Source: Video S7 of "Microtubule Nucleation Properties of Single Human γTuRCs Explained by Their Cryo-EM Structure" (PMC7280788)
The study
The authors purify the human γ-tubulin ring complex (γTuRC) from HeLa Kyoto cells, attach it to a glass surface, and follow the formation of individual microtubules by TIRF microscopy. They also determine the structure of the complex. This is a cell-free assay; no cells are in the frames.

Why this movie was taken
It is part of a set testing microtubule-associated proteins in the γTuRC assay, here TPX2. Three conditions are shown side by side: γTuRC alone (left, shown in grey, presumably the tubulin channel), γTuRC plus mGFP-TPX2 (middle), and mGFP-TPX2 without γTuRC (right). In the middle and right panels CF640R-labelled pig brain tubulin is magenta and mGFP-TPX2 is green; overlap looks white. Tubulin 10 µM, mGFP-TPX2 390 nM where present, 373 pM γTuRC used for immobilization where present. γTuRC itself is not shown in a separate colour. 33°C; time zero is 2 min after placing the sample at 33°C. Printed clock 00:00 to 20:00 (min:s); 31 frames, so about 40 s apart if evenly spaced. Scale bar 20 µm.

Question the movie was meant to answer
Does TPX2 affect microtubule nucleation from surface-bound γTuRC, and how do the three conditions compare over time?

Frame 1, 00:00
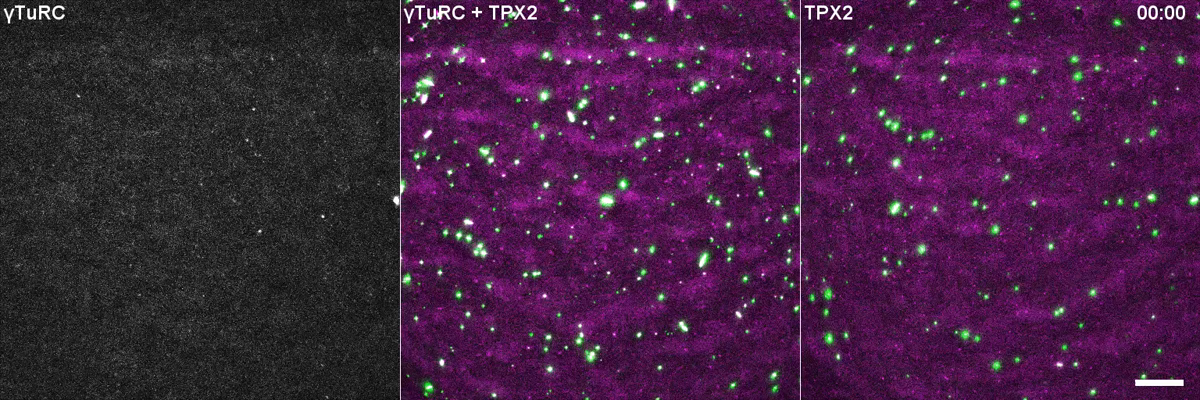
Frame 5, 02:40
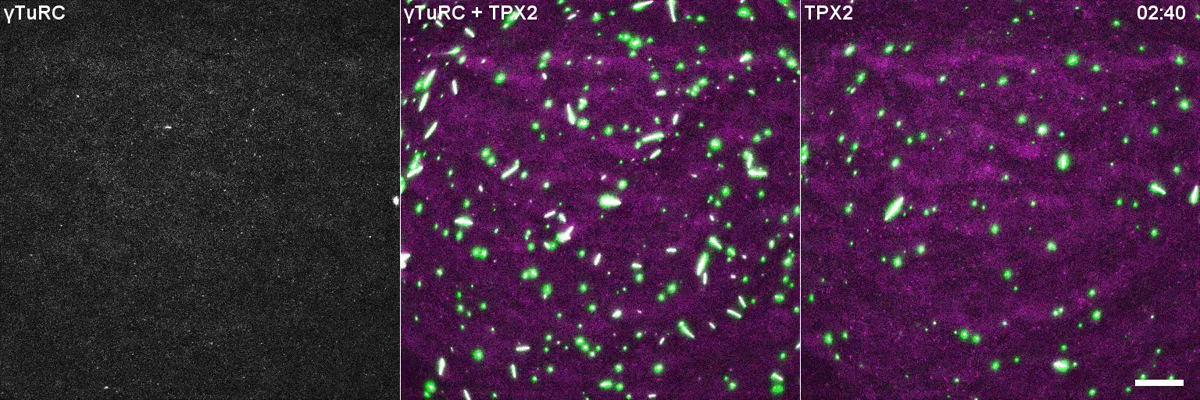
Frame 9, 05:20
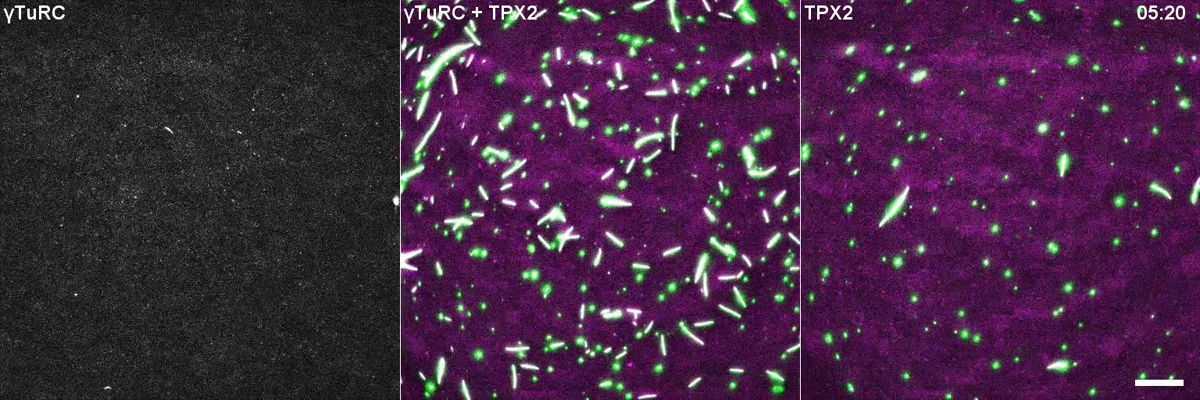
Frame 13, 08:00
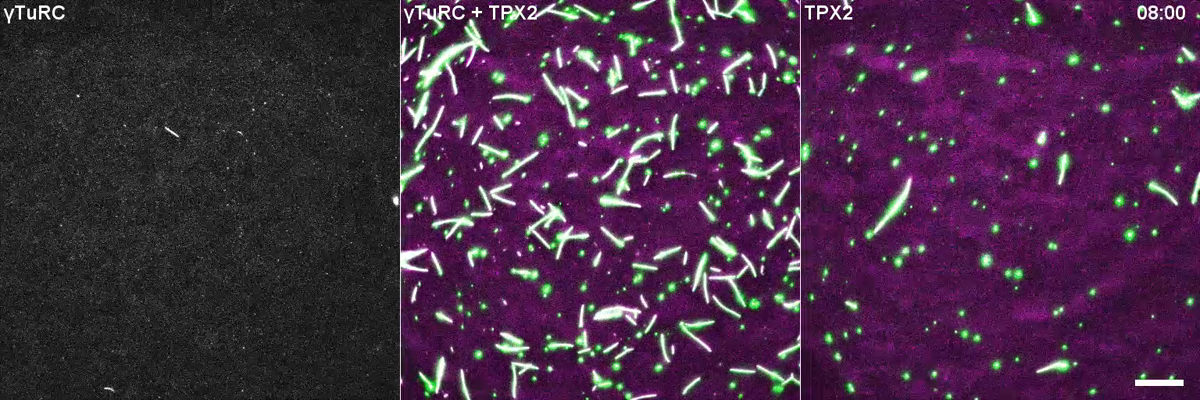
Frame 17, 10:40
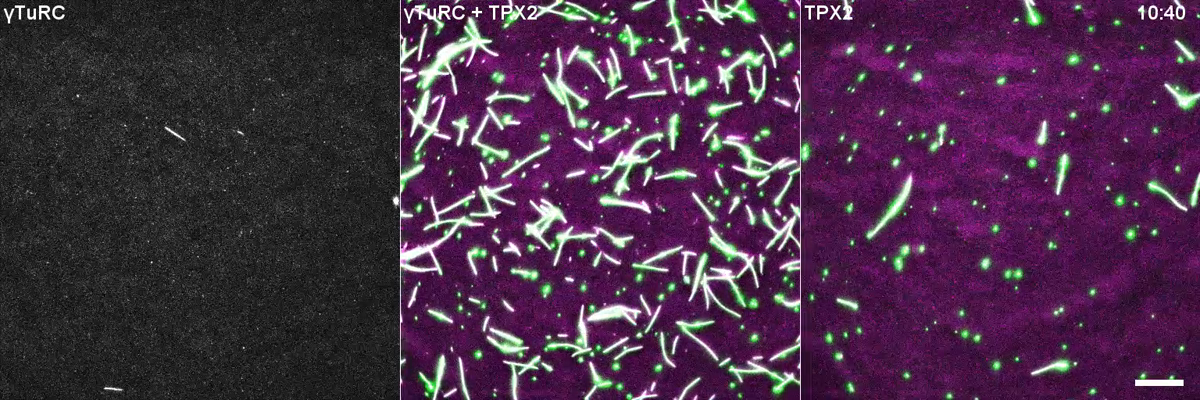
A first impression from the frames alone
Most new microtubules start away from visible TPX2 clusters. In the close-up many short rods first appear in clear spaces, for example several between 04:00 and 06:40, while nearby round clusters stay round and produce nothing for many minutes. If each cluster were the nucleating body, rods should emerge from clusters. This suggests that dispersed TPX2, or amounts too small to see, acts on γTuRC, and that large condensates are mostly bystanders. TPX2-tubulin condensates have been proposed as nucleation sites in other work, so the spatial separation matters.

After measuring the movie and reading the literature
Most filaments start away from TPX2 clumps
In one movie of surface-bound nucleating rings with the protein TPX2, 63 of 91 detected new filaments appeared clear of the bright TPX2 clumps, about what chance would give, and the authors had already sorted and counted the two kinds of start.

The decisive mechanistic tests cannot be run here: γTuRC is not shown, there is no non-condensing TPX2, and frames are 40 s apart. What can be tested is where filaments start.

In this assay, γ-tubulin ring complexes on glass start microtubules and TPX2 raises their number. At 390 nM TPX2 also forms bright round clumps. The first reader saw rods appear between clumps and called the clumps mostly bystanders.

The observation holds for this one field. Of 91 growing rods detected in frames 4-12, 63 (69%) lay more than 3 px (1.3 µm) from any clump present 120 s earlier; nearby random placements gave 67%. Twenty-one touched a clump, 23% against 21% expected, p=0.32. A second detector gave 7 of 51 against 9.0 expected. The TPX2-only panel, with similar clump numbers, gave 4 births. Synthetic rods check the test: recovery was low but similar at clumps (25 of 70) and in the open (28 of 70), and 19 of 25 clump-born rods were scored as touching. A majority born at clumps would have shown; a share up to about a fifth might not.

Several results cut against 'bystander'. Rods visibly grow from some clumps. Seventeen of 53 lasting clumps overlapped a rod, against 10.6 by chance. At 80 and 40 s births were closer to green than chance; late-detected rods counting their own TPX2 coat produce such an excess in the synthetic test, but I cannot show that this explains all of it.

That dispersed or invisible TPX2 acts on γTuRC is untested. In 26 isolated births a faint green signal was present in 31% at 120 s and 73% at 40 s, with red rising alongside. A short TPX2-coated filament and TPX2 arriving first both fit.

The source paper already has the central point. It says only a minor fraction nucleate from TPX2 accumulations, possibly condensates, and excludes them. Figure S4 plots the classes: at 390 nM I read about 148 γTuRC-mediated and 50 from TPX2 at 20 min, and its first image row shows a birth beside clumps. The authors suggest TPX2 may stabilise the nascent microtubule. Other opened papers report nucleating TPX2-tubulin condensates and little effect of low TPX2 on γTuRC.

No other movie can repeat this: mmc7 lacks TPX2 and mmc9 is a structure animation. What remains new is a distance statistic that agrees with the published classification.

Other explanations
1. Visible clumps nucleate most filaments: about 0.05. The test would see this, since 19 of 25 recovered synthetic clump-born rods scored touching, yet only 21 of 91 real births did. 
2. Faint TPX2 assemblies on γTuRC precede filaments: open, about 0.2 as a contributor. For: green in 31% of 26 births at 120 s, and green without red in 8-15% over the last 200 s against 1-4% background. Against: red rises alongside and green is the cleaner channel, so a short TPX2-coated filament fits equally; 69% show no green at 120 s. 
3. Clumps bias where γTuRC nucleates, or collect on rods, or rods grow into them: can explain 17 of 53 against 10.6; not separable here. 
4. Filaments formed in solution and landed: a minority in Figure S4; some strips show a long rod arriving whole. My detector does not separate them. 
5. Drift or threshold artefact: drift negligible; three thresholds and two detectors show no significant excess at 120 s, though the strictest is borderline (p=0.066).

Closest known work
Nearest: PMC7280788 (source, opened): same experiment and same separation of events, already counted. Left as new: only the distance statistic. 
PMC6959270 (King and Petry 2020; abstract in a check, passages opened): TPX2-tubulin co-condensates mediate nucleation; differs in studying condensates, not surface γTuRC beside them. 
PMC7338055 (Thawani 2020, passages opened): surface Xenopus γTuRC with 10-20 nM TPX2 gave 1.2-fold nucleation; says high TPX2 forms condensates that promote spontaneous nucleation. 
PMC6959992 (passages opened): 10 nM TPX2 did not enhance γTuRC; 50 nM formed nucleating co-condensates that precluded measuring γTuRC; branches came from TPX2/augmin puncta on template microtubules.

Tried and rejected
A check: centre points, whole-field random controls and lags of 1-2 frames made births look much closer to clumps (43% vs 9% at the lowest threshold, one frame earlier). Rejected as a test because non-growing clumps counted as births, nascent coated rods entered the green mask and uneven density was ignored; replaced in a check. Checks returned no output. The first spike-in scored 21 of 38 open-ground rods as touching; a check traced this to late detection.

